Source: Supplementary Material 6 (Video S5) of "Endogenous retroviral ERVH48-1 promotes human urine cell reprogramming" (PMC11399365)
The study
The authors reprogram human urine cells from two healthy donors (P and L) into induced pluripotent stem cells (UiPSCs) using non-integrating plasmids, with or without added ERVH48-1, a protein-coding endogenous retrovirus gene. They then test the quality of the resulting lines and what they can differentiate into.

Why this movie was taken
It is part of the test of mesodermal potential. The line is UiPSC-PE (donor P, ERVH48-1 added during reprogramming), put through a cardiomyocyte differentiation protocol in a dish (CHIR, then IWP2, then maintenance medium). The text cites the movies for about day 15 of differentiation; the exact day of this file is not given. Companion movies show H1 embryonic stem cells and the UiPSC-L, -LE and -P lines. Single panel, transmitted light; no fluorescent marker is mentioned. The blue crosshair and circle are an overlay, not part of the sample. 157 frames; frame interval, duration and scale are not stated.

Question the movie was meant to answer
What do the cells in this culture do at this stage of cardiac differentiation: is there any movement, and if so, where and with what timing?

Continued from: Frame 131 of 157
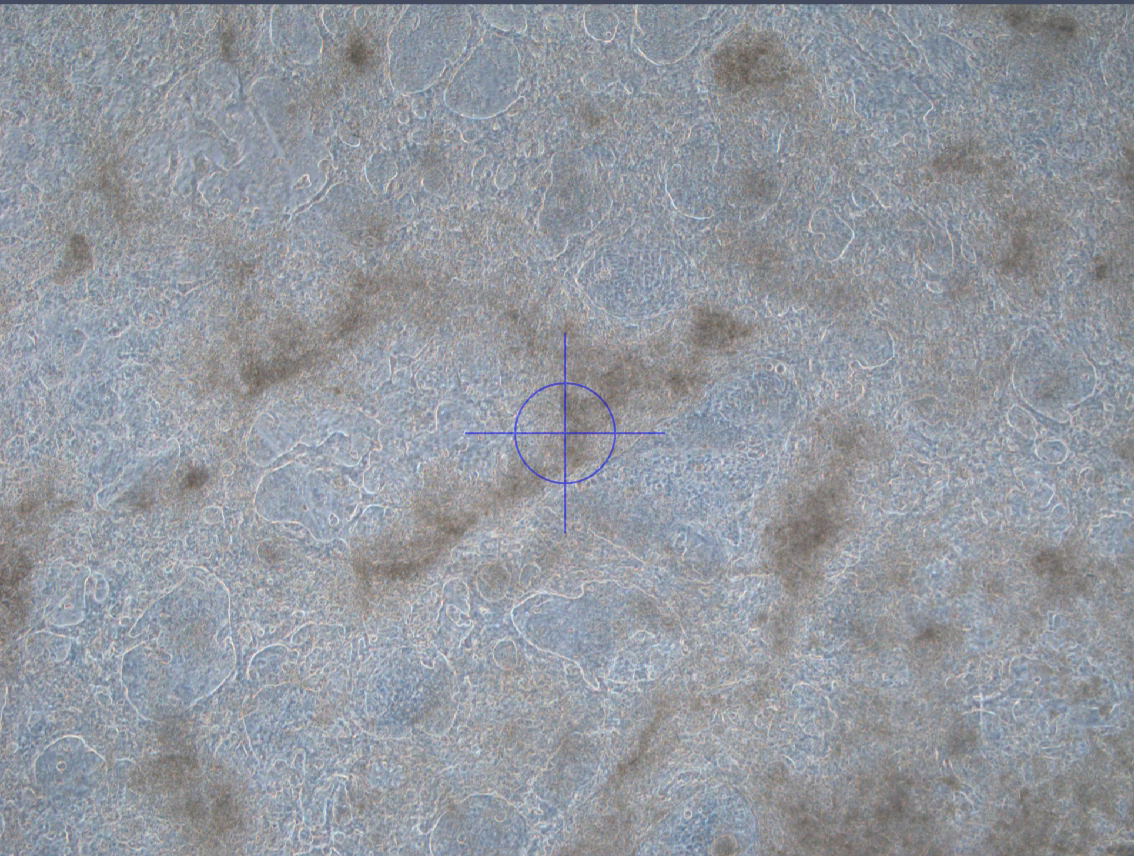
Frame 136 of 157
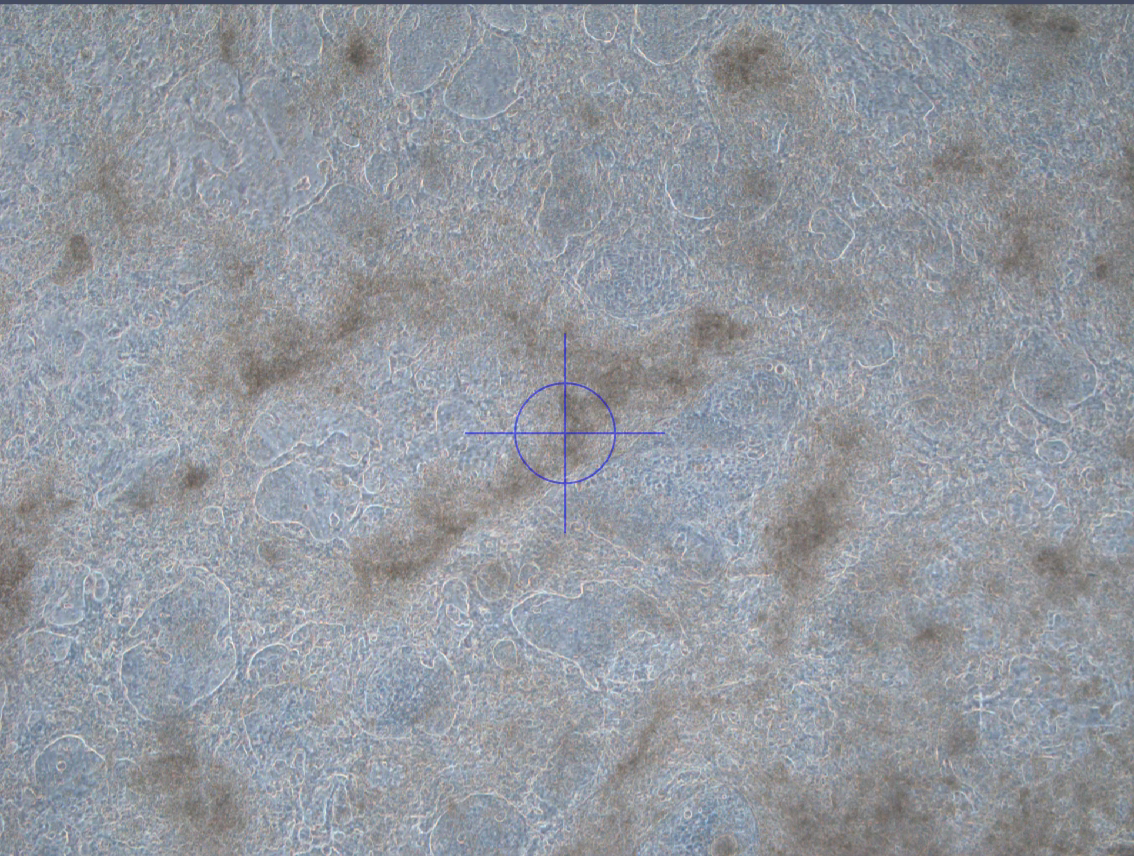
The sixth cord-side beat closes in on the cord. The upper arm compacts at about frame 132, the junction at about 132 to 133 and the lower arm at about 134 to 135, while the clump beyond the lower arm is already short. The junction therefore does contract, although its small movement mixes two rhythms: mostly that of the cord, with a weaker tug at the pace of the tissue beyond the ridge. It lies next to the fixed zone that separates the two sides, so this is where their pulls would be expected to overlap.

The outer clumps are long at first and begin another stroke by about frame 136, 17 to 18 frames after the last. Probably mechanical pull reaches the junction from both sides, but excitation does not pass across, because the rates stay different.

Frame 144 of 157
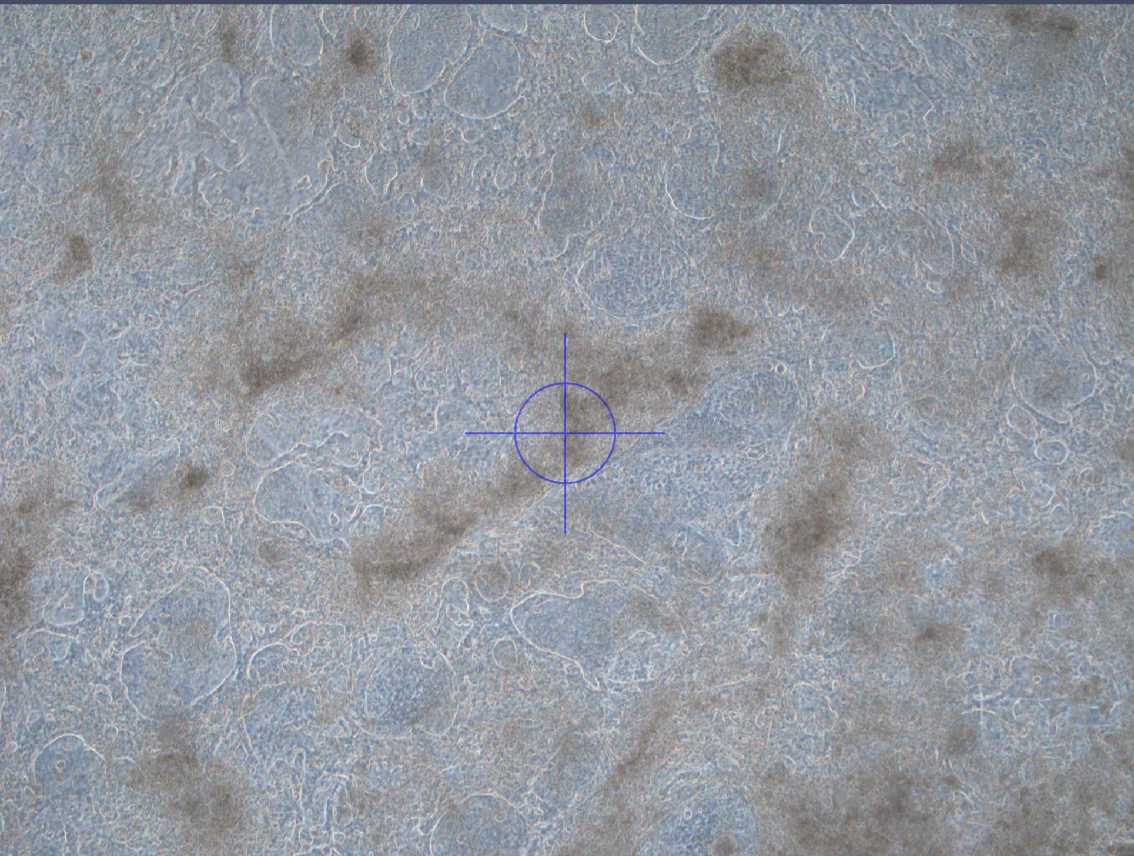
The outer side makes another full stroke while the cord side lets go. The clumps beyond the ridge shorten until about frame 138 to 140 and lengthen again by about 144, drawing the ridge outward and stretching it until about 141 before it recoils. The rounded patch and its ring neighbour go out and come back with them, so they show displacement and recovery. The outer rhythm, about one stroke every 17.4 frames, is real beating, even if compression also sharpens the borders in steps.

On the cord side, the clump at the end farthest from the smooth area lets go first, at about frame 139, followed by the upper arm at about 142 and the lower arm at about 144. That clump also contracted early, so its whole cycle has moved ahead of the arms.

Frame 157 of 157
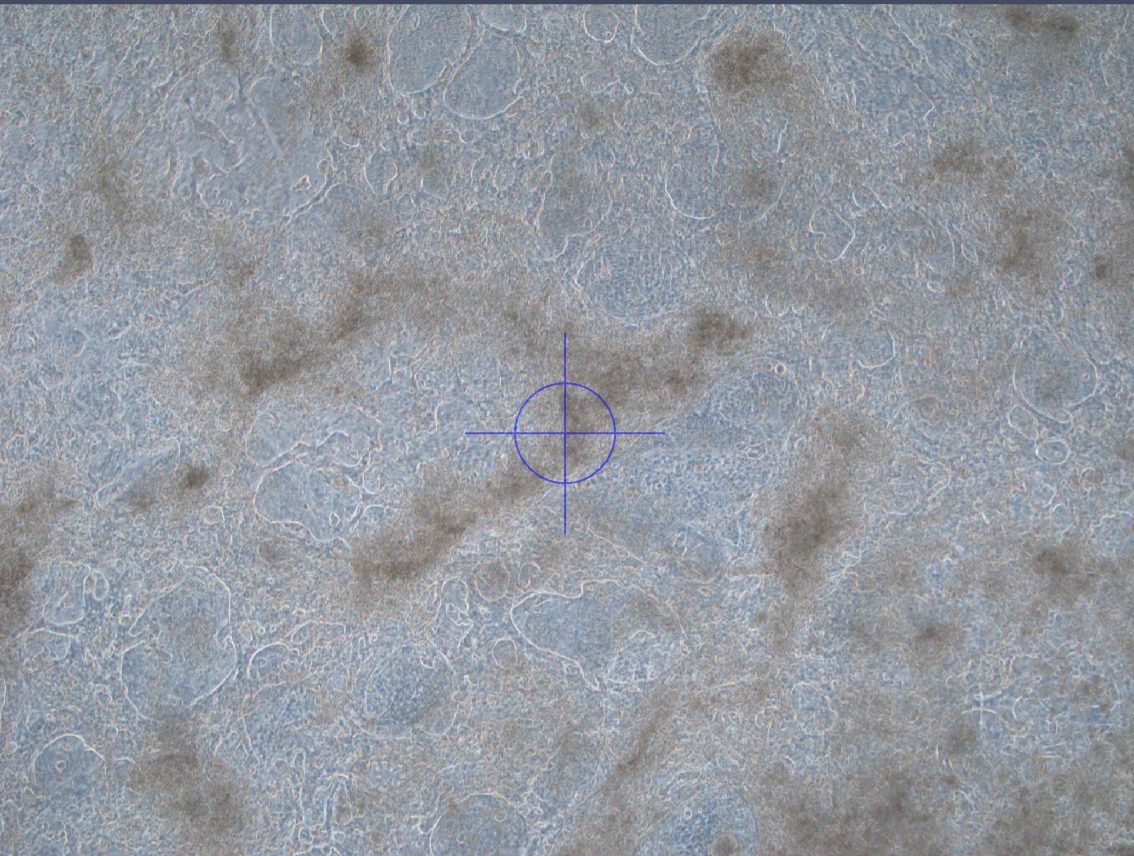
The last cord-side beat starts from two ends. The dark clump beyond the lower arm and the tissue beside it shorten first, at about frame 148, only some 18 frames after their previous beat; the usual starting site beyond the smooth area follows independently at about 149. The lower arm now compacts at about 152, before the upper arm at about 154 and the junction at about 156, the reverse of the earlier order. A second pacemaker has probably taken over that end. Beyond the ridge, the clumps relax by about frame 146 and make their ninth onset at about 153 to 155.

The culture does beat, with seven beats beyond the smooth area about 23 frames apart, and nine onsets beyond the ridge about 17.4 frames apart. Rhythmic, travelling shortening makes functional heart muscle the best reading; cardiac troponin staining would identify it.

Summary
In this kind of protocol, CHIR stabilises β-catenin and drives pluripotent cells into mesoderm, and IWP2 then blocks Wnt secretion, favouring cardiac fate. Cardiomyocytes made this way typically fire spontaneously: calcium entry triggers more release from the sarcoplasmic reticulum, myofilaments shorten, and gap junctions spread the excitation so that connected patches contract together.

The donor P culture beats throughout the recording, with movements so small that they are easily missed between still frames. It has two main regions. On the cord side, shortening starts beyond the smooth, wavy-bordered area past the upper arm (about frames 9, 32, 59, 82, 103, 126 and 149) and reaches the upper arm about 4 to 6 frames later and usually the lower arm and the clump beyond it by 6 to 10. The dark, thick tissue compacts by about 2 to 3% in area, while smooth patches are stretched; the largest swing, in the smooth area, is about 0.5% of the field's width. Beyond the ridge, the dark clumps shorten at about frames 15, 33, 51, 68, 85, 103, 120, 138 and 155, and pull the rounded patch and ridge outward. Tissue between cord and ridge hardly moves. Late on, the clump beyond the lower arm began to contract early, and in the last beat it led.

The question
The movie answers the question. The cells contract and relax rhythmically, in two regions that do not share a rate: about 23.3 frames per beat on the cord side (21 to 27) and about 17.4 beyond the ridge (roughly 16.5 to 18). One side often relaxes while the other shortens, as at frames 47 to 52, and part of the field stays fixed, which rules out stage drift, vibration or a common focus change. The beats coincide at frames 32 to 33 and again near 103, after three cord-side cycles and four outer ones, as two independent clocks would. Without a frame interval, no rate can be given in real time. Motion shows contraction, not cell identity, but repeated spontaneous, travelling shortening makes cardiomyocytes by far the likeliest source. The companion H1, UiPSC-P and UiPSC-LE fields also beat, each essentially at one rate; one field per line cannot tell whether the split here belongs to the line.

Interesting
1. Two pacemakers share one confluent sheet without capturing each other (high confidence for two rates, moderate for a conduction gap). The still zone between them may be non-muscle tissue; in other cultures, fibroblasts joining cardiomyocyte networks slow conduction and let synchrony fail (PMC3123623). Voltage or calcium mapping while pacing one side, then connexin 43 and troponin T staining of the gap, would test this.

2. The leading site on the cord side changed. In beats 1 to 5 the clump beyond the lower arm followed the upper arm; in beat 6 it preceded that arm, and in beat 7 it began first, with its interval shortened from 22 to 26 frames to about 18 (moderate confidence in a second pacemaker, as only two beats show it). Pacemaker regions often relocate in other stem-cell-derived cultures (PMC8920264). A longer recording with a wider field would show whether the shift lasts or comes from outside the view.

3. Thickness does not predict beating. The cord arms and outer clumps compact with each beat, but the equally dark ridge is stretched when the clumps shorten, so it is probably passive (moderate confidence). The smooth, bright-edged patches also stretch; they may be flat non-muscle cells or fluid-filled domes. Troponin T, α-actinin and vimentin staining aligned to a motion map, with blebbistatin to stop crossbridges, would separate pullers from pulled tissue.

